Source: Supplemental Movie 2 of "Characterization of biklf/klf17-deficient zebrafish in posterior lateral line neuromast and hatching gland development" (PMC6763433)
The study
The authors use CRISPR/Cas9 to make zebrafish lines with a disrupted klf17 gene, which encodes a zinc-finger transcription factor expressed in the blood island, hatching gland and lateral lines, and examine the embryos through early development. Earlier morpholino knockdown studies had suggested a role for klf17 in primitive red blood cell formation.

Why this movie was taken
It is part of the examination of blood in the mutants, one of three circulation movies (a wild-type embryo and two mutant allele combinations). This one shows a live klf17 uy22/uy22 embryo at 36 hours post-fertilization; uy22 is a 20 bp deletion predicted to remove most of the protein, including the zinc fingers. It is a single panel, apparently transmitted light with no fluorescent marker, showing the posterior part of the embryo with the tail tip at the right. Dark patches are unlabelled. There are 67 frames; the frame interval and scale are not stated, and no clock or scale bar is printed.

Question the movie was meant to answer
What is the state of blood circulation in an embryo lacking functional klf17 at this stage?

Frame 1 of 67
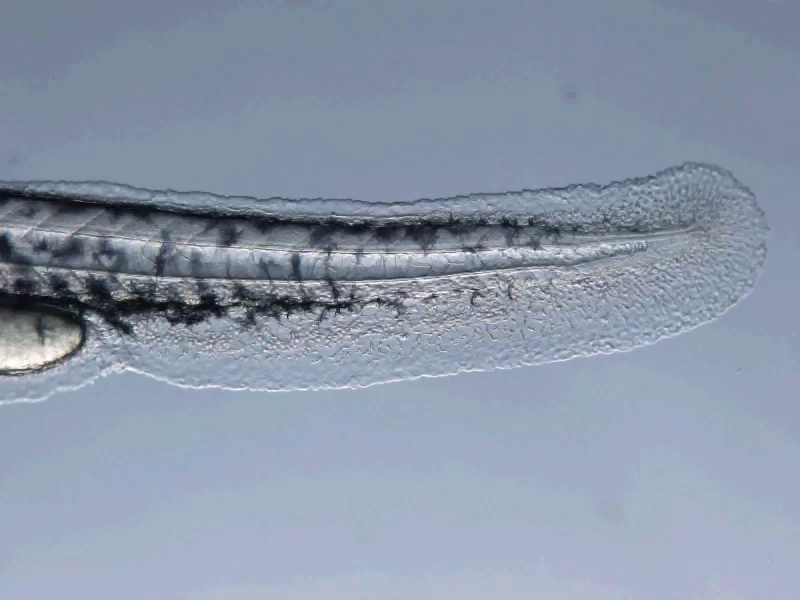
The tail of this klf17 mutant is a good place to test whether primitive red cells are made and carried, because at this stage arterial outflow and venous return run close together beneath the notochord. In zebrafish generally, primitive erythrocytes arise from the intermediate cell mass and posterior blood island and enter circulation at around 24 hours. The heart then drives them down the dorsal aorta into the caudal artery, and they turn near the tail end and return through the caudal vein and its plexus. Klf17 is expressed in the blood island and knockdown suggested it supports red cell formation. If no other factor can do its work, these vessels should carry few cells or none; a partner such as Klf1, expressed in the same tissue (PMC10415360), could keep them filled.

The tail itself looks well built: large vacuolated cells stiffen the notochord, spinal cord and muscle segments lie along it, and the fin fold is broad, with branched cells, probably fin mesenchyme, in its ventral part. Neural crest-derived melanophores, dark with melanin, form dorsal and ventral stripes and partly hide the vessels. Between the notochord and ventral fin, past the yolk extension, the tissue is coarse and granular, consistent with the caudal vessels and blood-forming tissue. One still image cannot separate blood cells from stroma or show flow; displacement in later frames must do that.

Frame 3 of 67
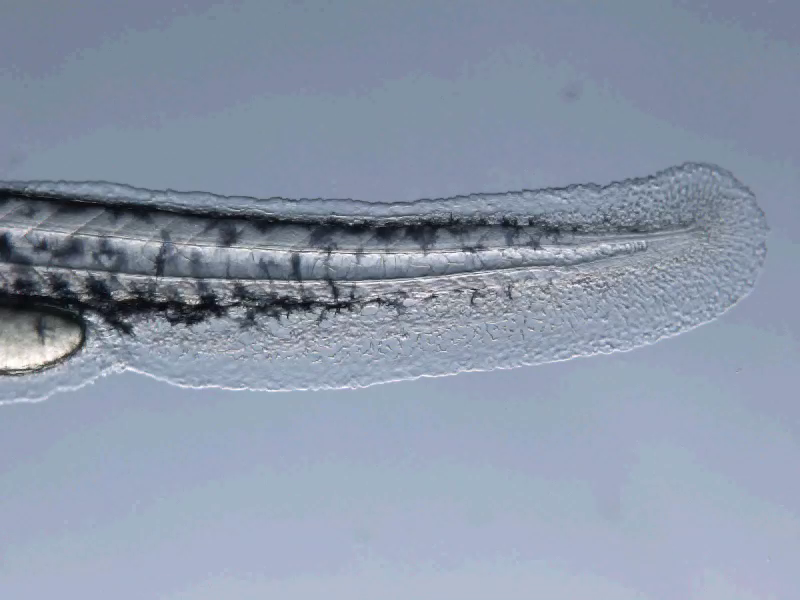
Blood is circulating in this mutant: cells fill the caudal artery just beneath the notochord and are carried toward the tail tip. The cell-sized grain there is wholly replaced at each step, and the pattern advances tailward by about two artery widths per frame. The notochord cells, melanophores and fin mesenchyme hold their places, so the embryo is neither twitching nor drifting. Most circulating cells at this age are primitive erythroid (PMC10415360), so these are probably erythrocytes made without intact Klf17.

A second band of cells in a broad channel below the ventral melanophores is also replaced from frame to frame. It is probably the ventral part of the caudal vein plexus, though its direction cannot be read over two steps. Small, smooth oval areas just beneath the melanophore stripe stay fixed and no cells cross them. They are probably tissue islands between venous channels: in zebrafish, ventral sprouting from the vein forms a primitive plexus by 32–36 hours (PMC10706262).

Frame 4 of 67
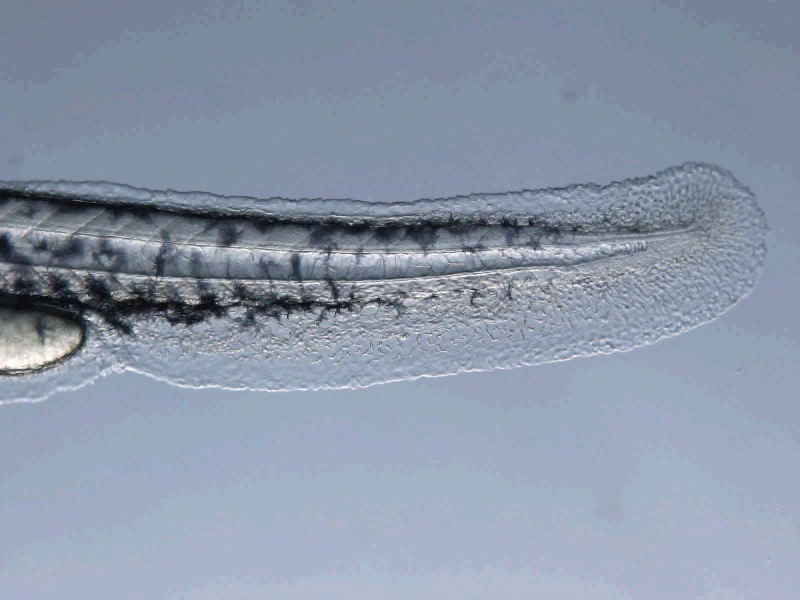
The heart keeps driving blood down this mutant's caudal artery: the cells beneath the notochord move toward the tail by nearly two artery widths in this one step. That is somewhat less than in the step before, as expected if a pressure surge is beginning to decay. The ventral channel below the melanophores also exchanges its cells, so the venous side is carrying blood too. The branched fin mesenchyme, notochord cell borders and smooth islands keep their shape and place, which excludes a twitch or focus shift as the cause.

The cells move farther than their own spacing between frames, so individuals are hard to follow by eye, but the pattern as a whole shifts in one direction. If they are erythrocytes, some primitive red cells form and circulate without intact Klf17, perhaps because Klf1 shares the work: circulating cell number falls in klf1-klf17 double mutants but not in either single mutant (PMC10415360).

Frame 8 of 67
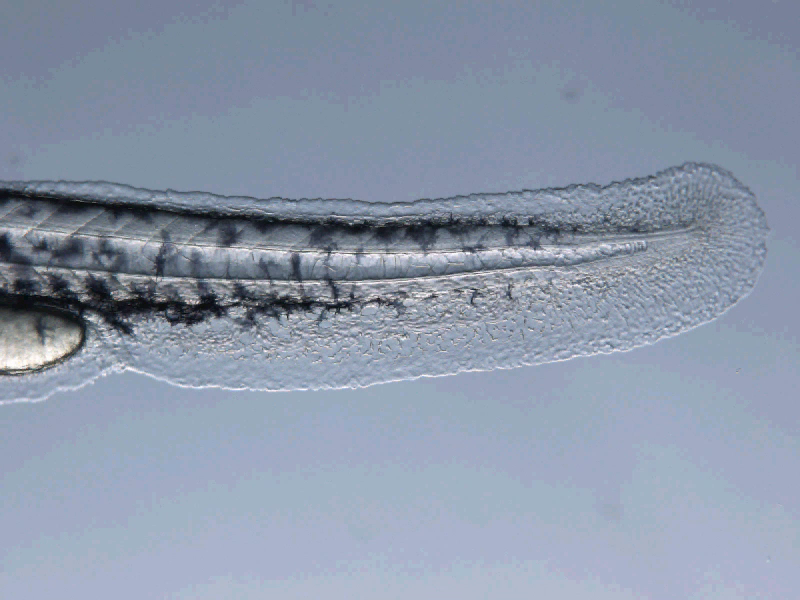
Blood in this mutant completes the caudal circuit and moves in pulses. Arterial cells beneath the notochord slow over three steps, from a little more than one artery width per frame to slightly less than one, then surge again in the last step, at least in the part nearer the trunk. A slow phase followed by a fresh surge is what ventricular relaxation and the next ejection should produce.

Below the melanophores, the cells run the other way, toward the head, at roughly one artery width per frame. The arterial stream turns into this venous bed near the last ventral melanophores, well short of the notochord tip. The vessels stay full of cells in both phases, and the grain changes around stable walls and islands, so the venous bed is carrying blood and not visibly remodelling. A continuous, cell-rich stream argues against a severe loss of primitive red cells without intact Klf17; a milder anaemia would need cell counts against wild type.

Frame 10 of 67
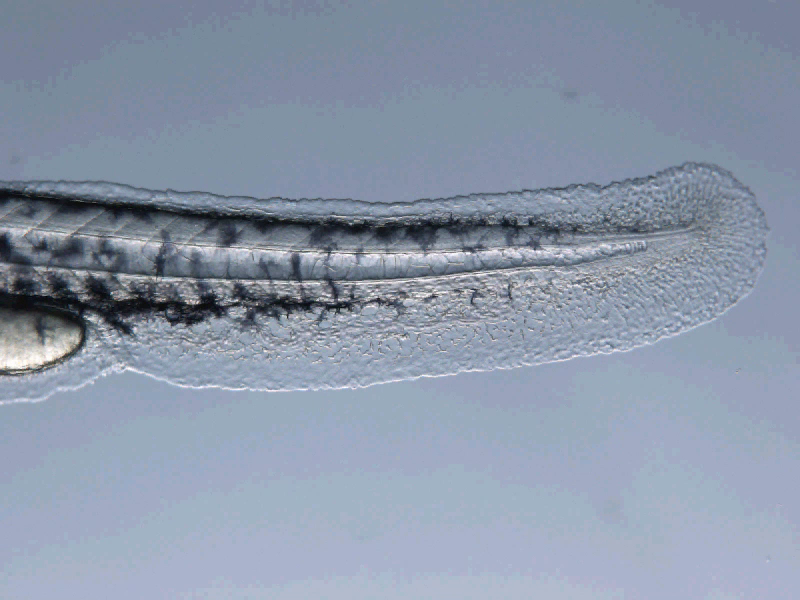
The arterial surge continues through this mutant's tail. Cells beneath the notochord move toward the tail tip by nearly two artery widths in each of the two steps, about twice as far as in the slow phase just before. The heart is therefore probably still in, or just past, ejection. The venous cells below the melanophores are also exchanged, and they continue around the smooth islands without crossing them.

The notochord cells, melanophore branches and fin mesenchyme hold their places, so muscle is not moving the blood. Texture alone would not prove a cell supply, because endothelium and overlying skin can look granular too. Here the texture travels along the vessel, which only its contents can do.

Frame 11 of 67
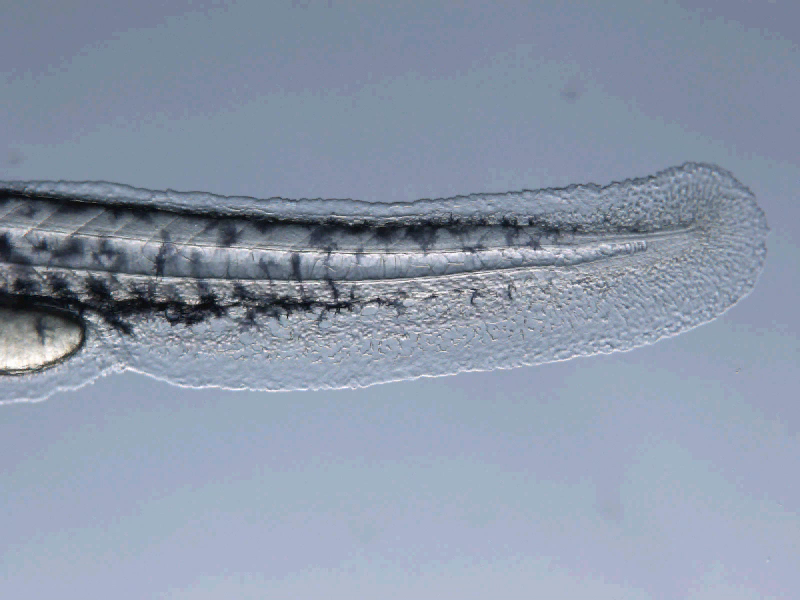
Arterial flow slows in this step: cells beneath the notochord still advance toward the tail, but by little more than one artery width, down from nearly two. This is the decay after an ejection, when the ventricle relaxes and pressure in the elastic arterial tree falls. Flow does not stop or reverse, so the stream is pulsatile but continuous.

Venous cells below the melanophores are also replaced, while the notochord borders, melanophore branches and fin mesenchyme stay in place. A slowing of this kind is part of a normal heartbeat and gives no sign that blood is stalling without intact Klf17.

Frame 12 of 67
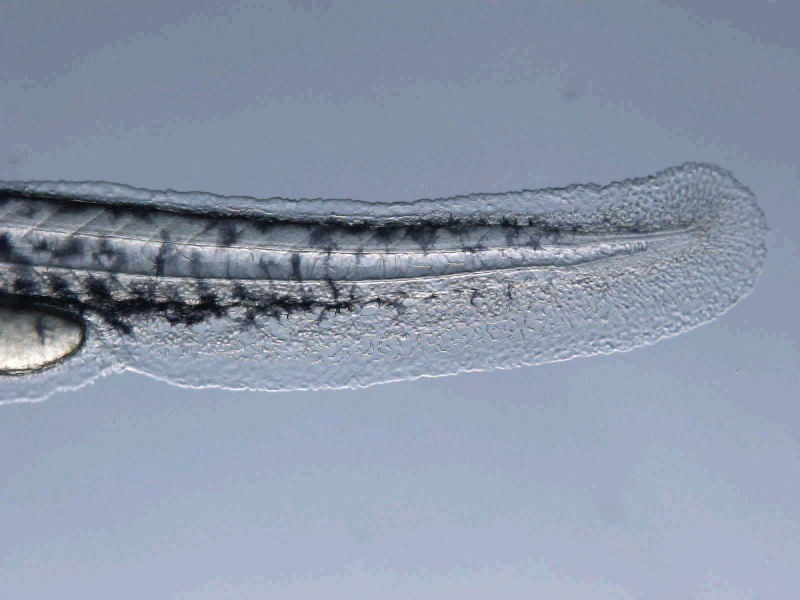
The mutant's artery is now in the slow part of its cycle. Cells beneath the notochord advance toward the tail by about one artery width, the least since the last surge, and they keep moving between surges. Venous cells below the melanophores run headward at a similar pace, so return flow also persists while arterial flow is slow.

The melanophores, notochord cells, fin mesenchyme and smooth islands keep their places. The artery stays filled with cells as it slows, so the slow phase reflects cardiac timing and not a gap in the red cell supply.

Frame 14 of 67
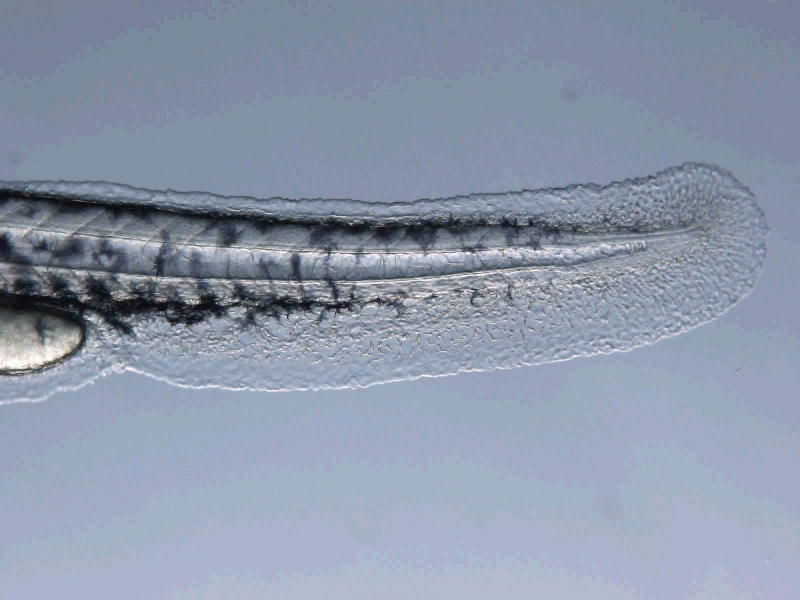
A new heartbeat reaches this mutant's tail. Arterial cells creep forward by about one artery width in the first step and then jump toward the tail in the second, most strongly in the part of the artery nearer the trunk. The last surge began about six frames earlier, so the heart beats roughly once every six frames. In other zebrafish embryos, caudal flow has the same fast and slow rhythm, and it matches the heart rate counted directly (PMC2664803).

Venous cells below the melanophores keep being exchanged. The smooth ovals beneath the melanophore stripe stay in place and no cell crosses them. Where moving cells run around both sides of an island, it is a gap in the plexus and not a stalled channel; ovals nearer the stripe could still be unperfused spaces.

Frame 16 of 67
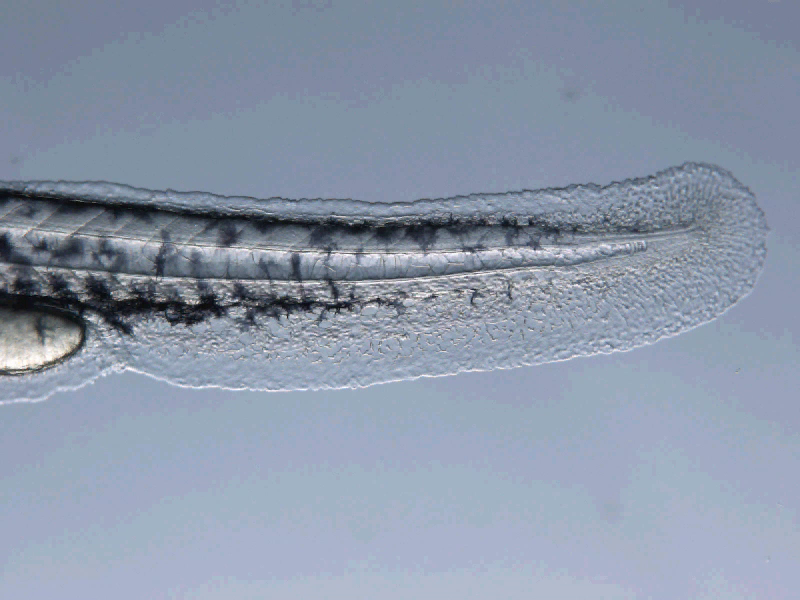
Arterial flow in this mutant stays fast through both steps. Cells beneath the notochord move tailward by about two artery widths and then slightly less, as the surge that began just before frame 14 peaks and starts to fade. The venous channel exchanges its cells in both steps, so fast arterial inflow is matched by continuing return.

The notochord, pigment cells and smooth ovals hold their places, so the embryo is still and the moving cells alone account for the change. The timing repeats the earlier beat, which suggests a regular rhythm in an embryo without intact Klf17.

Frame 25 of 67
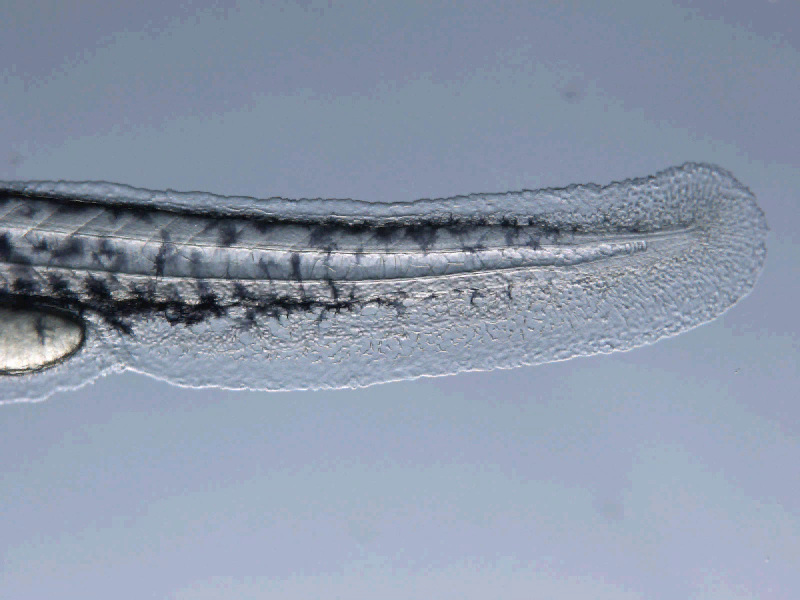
The mutant's heart drives one more complete pulse through the tail. Arterial cells slow to about one artery width per frame, surge toward the tail at nearly two widths per frame from about frame 19 to 22, and slow again by frame 25. They never stop or turn back. Cells in the ventral venous channel run toward the head throughout, so the loop stays open in both directions.

The vessels keep the same density of grain, with no growing mass of cells in the venous bed and no bleed into the fin. With return flow visible, that now says that venous drainage keeps pace with arterial supply. The smooth ovals, fin mesenchyme and melanophore branches hold their shape, so the tissue is not visibly remodelling.

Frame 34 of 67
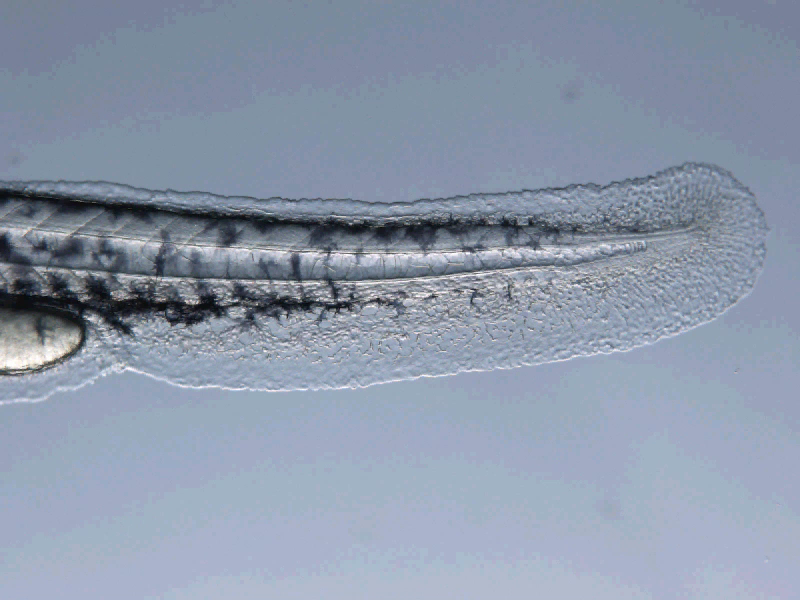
Two arterial surges pass through this mutant's tail, separated by a slow phase. Cells beneath the notochord move fast toward the tail until about frame 28, slow to about one artery width per frame for three steps, and then speed up again to about two. The interval between surges, about six frames, matches the earlier beats, so the rhythm is steady so far.

Cells below the melanophores are also replaced throughout, although headward displacement cannot be read clearly over these particular frames. The notochord, muscle segments and melanophores stay in register, so no muscle twitch is shaking the vessels. The smooth ovals keep their outlines and no cell mass builds up around them. The stream never empties, which makes a cell-poor or stalled circulation unlikely here without intact Klf17.

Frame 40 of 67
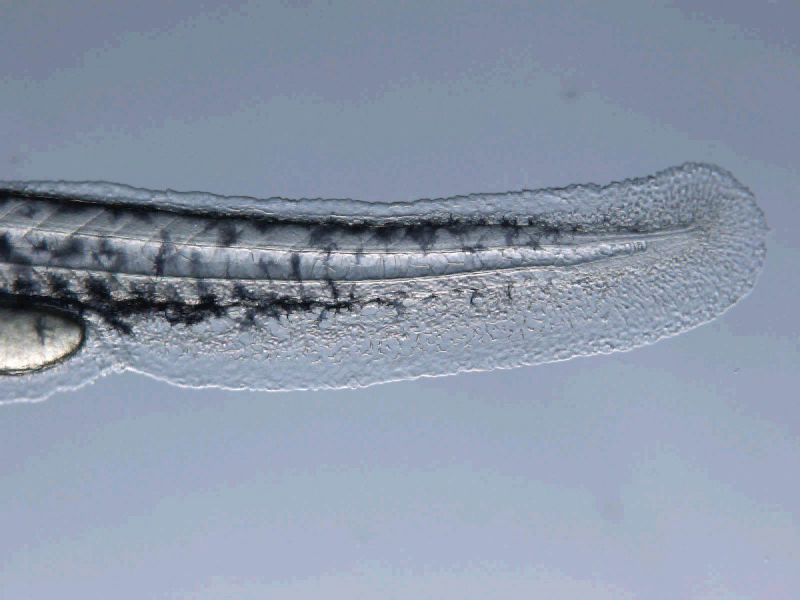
Blood keeps moving toward the tail in this mutant's artery, though this beat is less sharply divided than the earlier ones. The cells stay fairly fast, with only a small dip near frame 36, and then slow toward frame 40. A weaker slow phase could be a slightly irregular beat, or the few frames per beat could have caught it poorly. Venous cells below the melanophores continue toward the head at about one artery width per frame.

The melanophores keep their branches and pigment spread, so shifting melanin is not hiding or uncovering the vessels. A movie spanning so few heartbeats probably covers only seconds, whereas vessel sprouting takes much longer, so the absence of venous remodelling says little about how the plexus develops in this mutant. It is long enough, however, to show that cells flow through the plexus and do not collect in it.

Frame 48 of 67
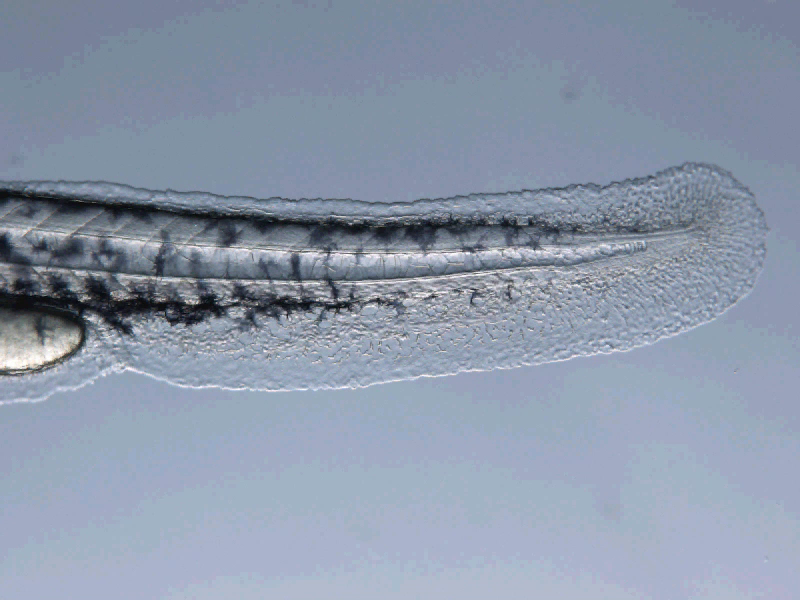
The mutant's pulse is distinct again over these eight steps. Arterial cells start slow, surge toward the tail at about two artery widths per frame from roughly frame 42 to 45, drop back to about one, and begin to speed up by frame 48. Cells in the ventral venous channel run toward the head at about one artery width per frame, so outflow and return are both visible.

In zebrafish embryos, counts near this age range from about two to a little over three beats per second (PMC2664803, PMC7005164). At such a rate, one pulse every six frames or so would make each frame a fraction of a tenth of a second, which is why individual arterial cells outrun the eye. The streams are cell-rich, but whether loss of Klf17 reduces red cell number slightly cannot be judged without counts.

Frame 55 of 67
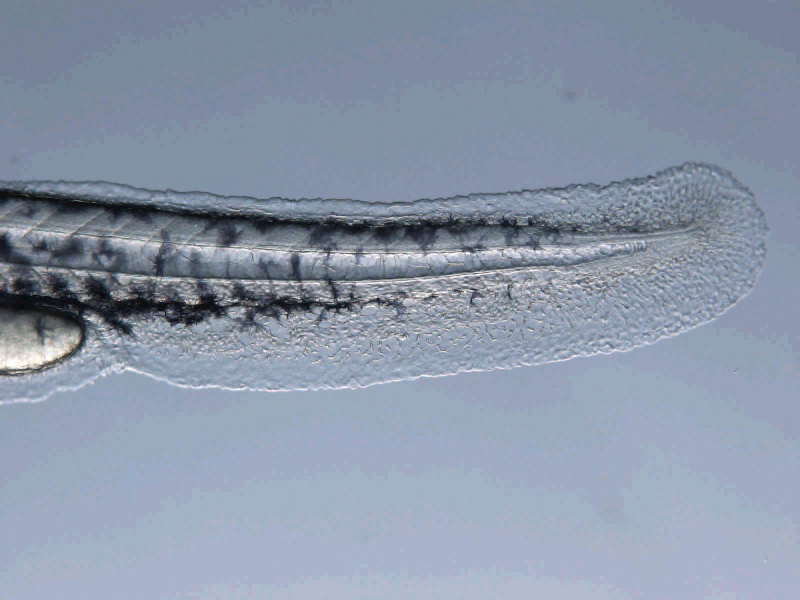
Pulsed circulation continues through this mutant's tail. Arterial cells run fast to about frame 50, slow to about one artery width per frame for two steps, surge again and start to slow by frame 55. Venous cells below the melanophores return headward as before. The fin mesenchyme and notochord cells, by contrast, stay fixed.

The flowing cells, not the healthy look of the tail, are the evidence about blood. Zebrafish embryos can survive for several days without circulation (PMC7554775), and red cell-deficient lines reach larval stages (PMC10281259), so an intact tail would fit a bloodless embryo just as well. Here the vessels are visibly supplied with cells, which shows that intact Klf17 is not needed to make and circulate them.

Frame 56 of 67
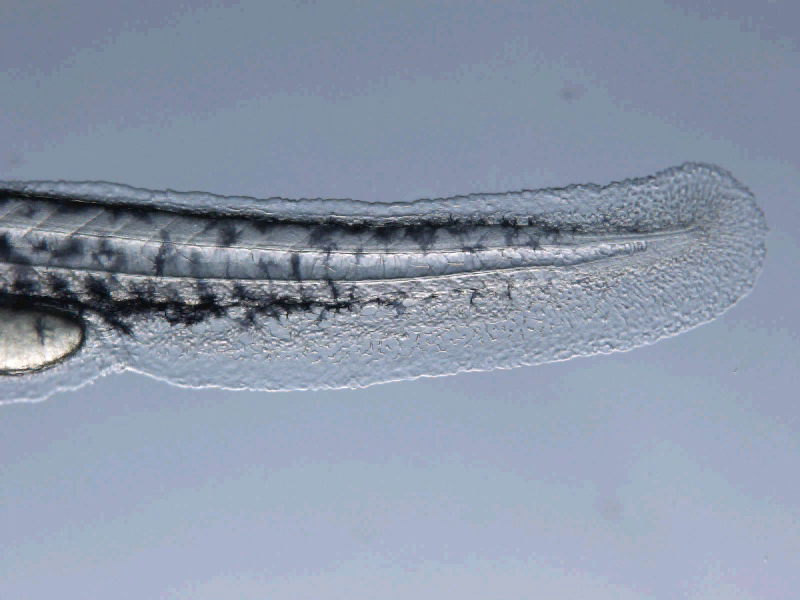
Arterial flow is slowing in this single step. Cells beneath the notochord advance toward the tail by a little more than one artery width, as the surge of the last few frames fades. Cells in the ventral channel are also replaced, though their direction cannot be read from one pair of frames.

The notochord cell borders, pigment branches and smooth ovals beneath the melanophore stripe keep their outlines, so neither a muscle twitch nor a visible change in vessel shape accompanies the step. The slowing belongs to the repeating heartbeat and is not a loss of flow.

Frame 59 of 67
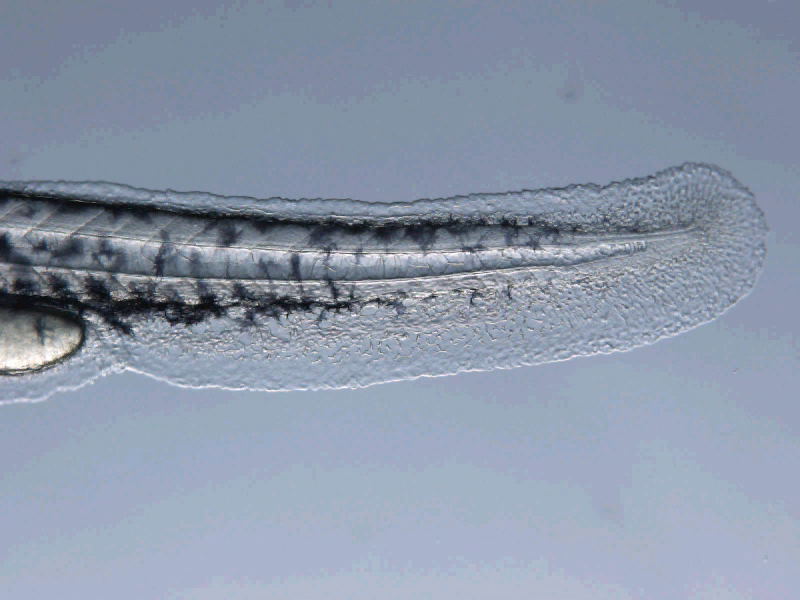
The mutant's artery passes from its slow phase into the next beat. Cells beneath the notochord advance by about one artery width in each of two steps and then by nearly two in the third, while venous cells below the melanophores keep running toward the head. The fin mesenchyme, notochord cells, pigment branches and smooth ovals all keep their places.

The moving cells show through their outlines against plasma, because single primitive erythrocytes are probably too pale to stand out by haemoglobin. Flow therefore shows that cells form and circulate without intact Klf17, but not how much haemoglobin they hold. In zebrafish lacking both Klf1 and Klf17, haemoglobin staining at two days is reduced (PMC10415360), so that trait needs its own stain in this mutant.

